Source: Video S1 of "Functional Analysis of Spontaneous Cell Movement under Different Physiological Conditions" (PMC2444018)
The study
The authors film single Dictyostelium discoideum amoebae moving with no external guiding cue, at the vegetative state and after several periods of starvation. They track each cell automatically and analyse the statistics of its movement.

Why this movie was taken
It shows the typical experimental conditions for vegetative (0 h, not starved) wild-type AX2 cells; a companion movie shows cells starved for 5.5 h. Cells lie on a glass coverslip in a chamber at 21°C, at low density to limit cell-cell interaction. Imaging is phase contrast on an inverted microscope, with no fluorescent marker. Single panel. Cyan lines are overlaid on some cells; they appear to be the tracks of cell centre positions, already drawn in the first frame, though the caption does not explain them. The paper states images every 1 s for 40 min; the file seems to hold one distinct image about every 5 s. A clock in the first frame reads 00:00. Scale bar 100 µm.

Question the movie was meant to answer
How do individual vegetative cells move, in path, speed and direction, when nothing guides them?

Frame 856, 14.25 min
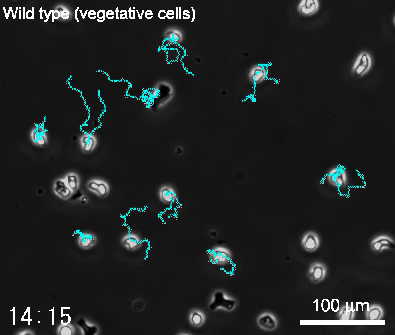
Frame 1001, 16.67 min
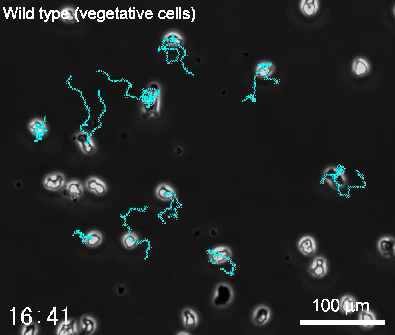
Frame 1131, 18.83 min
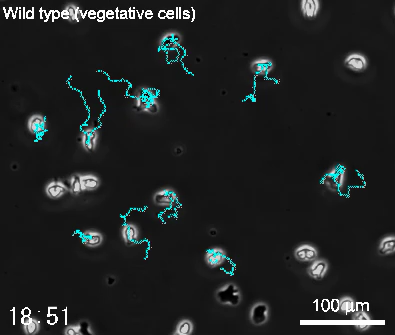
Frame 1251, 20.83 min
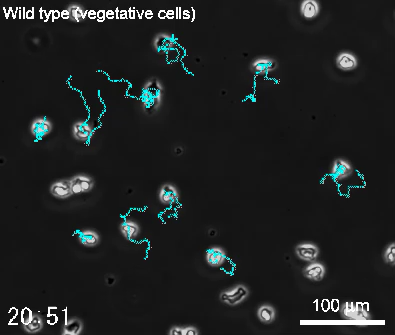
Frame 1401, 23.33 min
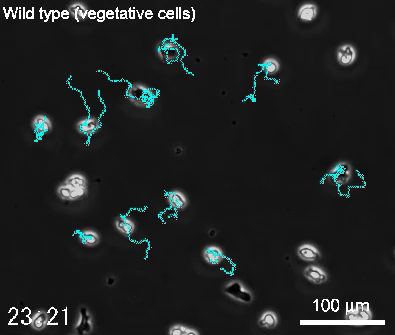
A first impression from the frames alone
The V-track cell's turning front reaches a fixed particle, which is then no longer visible. Seen: a small dark speck sits at one spot beside the bend from 0.00 min. At 16.0-17.1 min the V-track cell stops and sends its thin oblique front right up to it. The speck is still just visible at the cell's edge at about 18.8-19.4 min. It is absent from the sampled frames from 20.57 min on, even though the cell later uncovers the spot. A ring-shaped speck elsewhere in the close-up stays fixed for all 40 min. A dark smudge inside the V is left in place although the same cell passes it, so general wash-off or drift is unlikely. Established: vegetative Dictyostelium are phagocytes. Inference: the turn, so far read as spontaneous front replacement, may have been biased by touching or sensing a particle, followed by uptake or dislodgement. If so, a run analysed as unguided contained a local cue.

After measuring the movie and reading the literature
Crawling amoeba drags, then covers, a stuck speck
One vegetative amoeba reached a speck that had sat still on the glass for 17 minutes, the speck shifted about 6 µm towards the cell as its front pulled back, and about two minutes later the cell covered it and it was not seen again; the cell had already slowed before any contact that can be seen.

Limits first: this is one event in one cell, uptake itself cannot be seen, and earlier contact by a thin filopodium inside the phase halo cannot be ruled out.

Within those limits the observation is real. A vegetative Dictyostelium cell tracing a V-shaped path meets a small speck that had held its position to about 0.1 px for nearly 16 minutes. The cell's bright wall closes the gap at about 16.75-17.2 min. As the front then pulls back, between 17.17 and 17.50 min, the speck moves about 5 px (6 µm) towards the cell, while three reference specks move by about 0.3 px or less. The nearest drifting particle was going the other way. The speck lies beside the cell for almost two minutes, is overlapped from about 19.2 min, and is not seen from 19.75 min. After the cell leaves, both positions are at background and no detached speck is found. Removal by the cell is well supported. Internalisation is inferred: the cell's own contours and the drawn track hide any inclusion.

The causal reading fares worse. With the overlay filled in, the cell had slowed from 5.6 px/min at 12 min to 1.6 at 14.5 min, before visible contact. It did recoil away from the speck at 17-17.5 min, so contact may have affected that recoil. But of 32 pauses followed by a turn of more than 90 degrees, 28, in 13 tracks, had no listed fixed speck within 28 px; 3 had one within 20 px, this event included. Movement near specks was not biased towards them: mean cosine -0.12 over 5 cell-speck pairs, against a random-position null of -0.03, SD 0.16. This cell alone gave +0.27 over 7 steps. That test is weak, and it covers fixed, visible specks only. Cells covered enough ground to predict about three contacts by chance; one clear contact and one grazing approach were seen. In the grazing approach the speck was left in place.

Video S2 cannot test this, since its two clear debris sites were not approached. The source paper reports no particles or uptake in its text or in Figures 1-4; Figure S1 was not available. Stalled and renewed uptake in Dictyostelium and removal of stuck bacteria by macrophages are published. What remains is an incidental case of debris capture, with no support for debris as a general cause of turning.

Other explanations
1. Dislodged and washed away: about 6%. For: a speck at the cell group drifted off after lying beside cells. Against: no departing speck at 5 s sampling.
2. Carried on or under the cell without uptake: about 28%. For: no inclusion resolved, and the detector is blind at the cell rim. Against: not seen at the cell edge in later frames viewed.
3. Image artefact: about 1%. No repeated frames among the 481 kept; reference specks almost unmoved.
4. Movement directed to the speck from a distance: about 8%. For: the front advanced towards it, and for this cell the mean cosine between movement and speck bearing was +0.27 over 7 one-minute steps. Against: over all 5 cell-speck pairs the mean was -0.12, against a random-position null of -0.03, SD 0.16. Low power: 5 pairs, 8 specks, no positive control.
5. Contact makes the front recoil and the cell re-route: about 20%. For: recoil at 17.2-17.5 min, together with the drag. Against: slowing came first; 28 of 32 similar turns had no listed fixed speck within 28 px. At (198,59) another front turned away without capture, which could be read either way.
6. Chance meeting: favoured. Cells covered about 25-33% of the initially free field, predicting about 3 contacts for 8-10 specks; about 1-2 seen. No excess; P(at most 1) was 0.10-0.19.

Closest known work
Nearest: PMC3022777 (opened, passages read): Dictyostelium with budded yeast; uptake stalls, the cup retracts, and a later attempt succeeds or the particle is released. Same: organism and failed-then-renewed engagement. Differs: known particles added, fluorescent actin, no track analysis in the passages read.
PMC3791455 (opened, passages read): macrophages lifting surface-bound E. coli; contact persists after retraction and lift-off needs a lamellipodium under the bacterium. Same: stuck target, retraction, later uptake. Differs: macrophages; no inward movement of stuck bacteria by filopodia there, though earlier reports of pulling are cited.
PMC13117700 (opened, passages read): in macrophages, phagocytic extension is coupled to cell movement and reverses on retraction. Differs: cell type, opsonised needles.
PMC5476428 (opened, passages read): Dictyostelium engulfs beads and migrates to bacteria.
PMC5299216 (abstract only): bead carried rearwards on a fibroblast lamellipodium.
Left as new: only this incidental instance, of an unidentified stuck speck dragged on front retraction and then covered, within a movie presented as unguided movement.

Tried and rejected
Speck census: of the clear-field specks present from the start, only this one was covered. Weak sites on the overlay were discarded. The dark smudge inside the V persists while the cell passes, but it abuts the overlay and looks blocky, so it is a weak control. Chance-contact estimate: no excess. Debris-turning test: no bias, low power. The first cell outline took in overlay-edge pixels, so speeds were remeasured with the overlay filled in; the slowing before visible contact remained. Following an inclusion failed. An early census returned no output; a first candidate list was swamped by overlay pixels. Not run: turning analysis with drifting particles or sub-resolution debris, and any test for hidden filopodia.

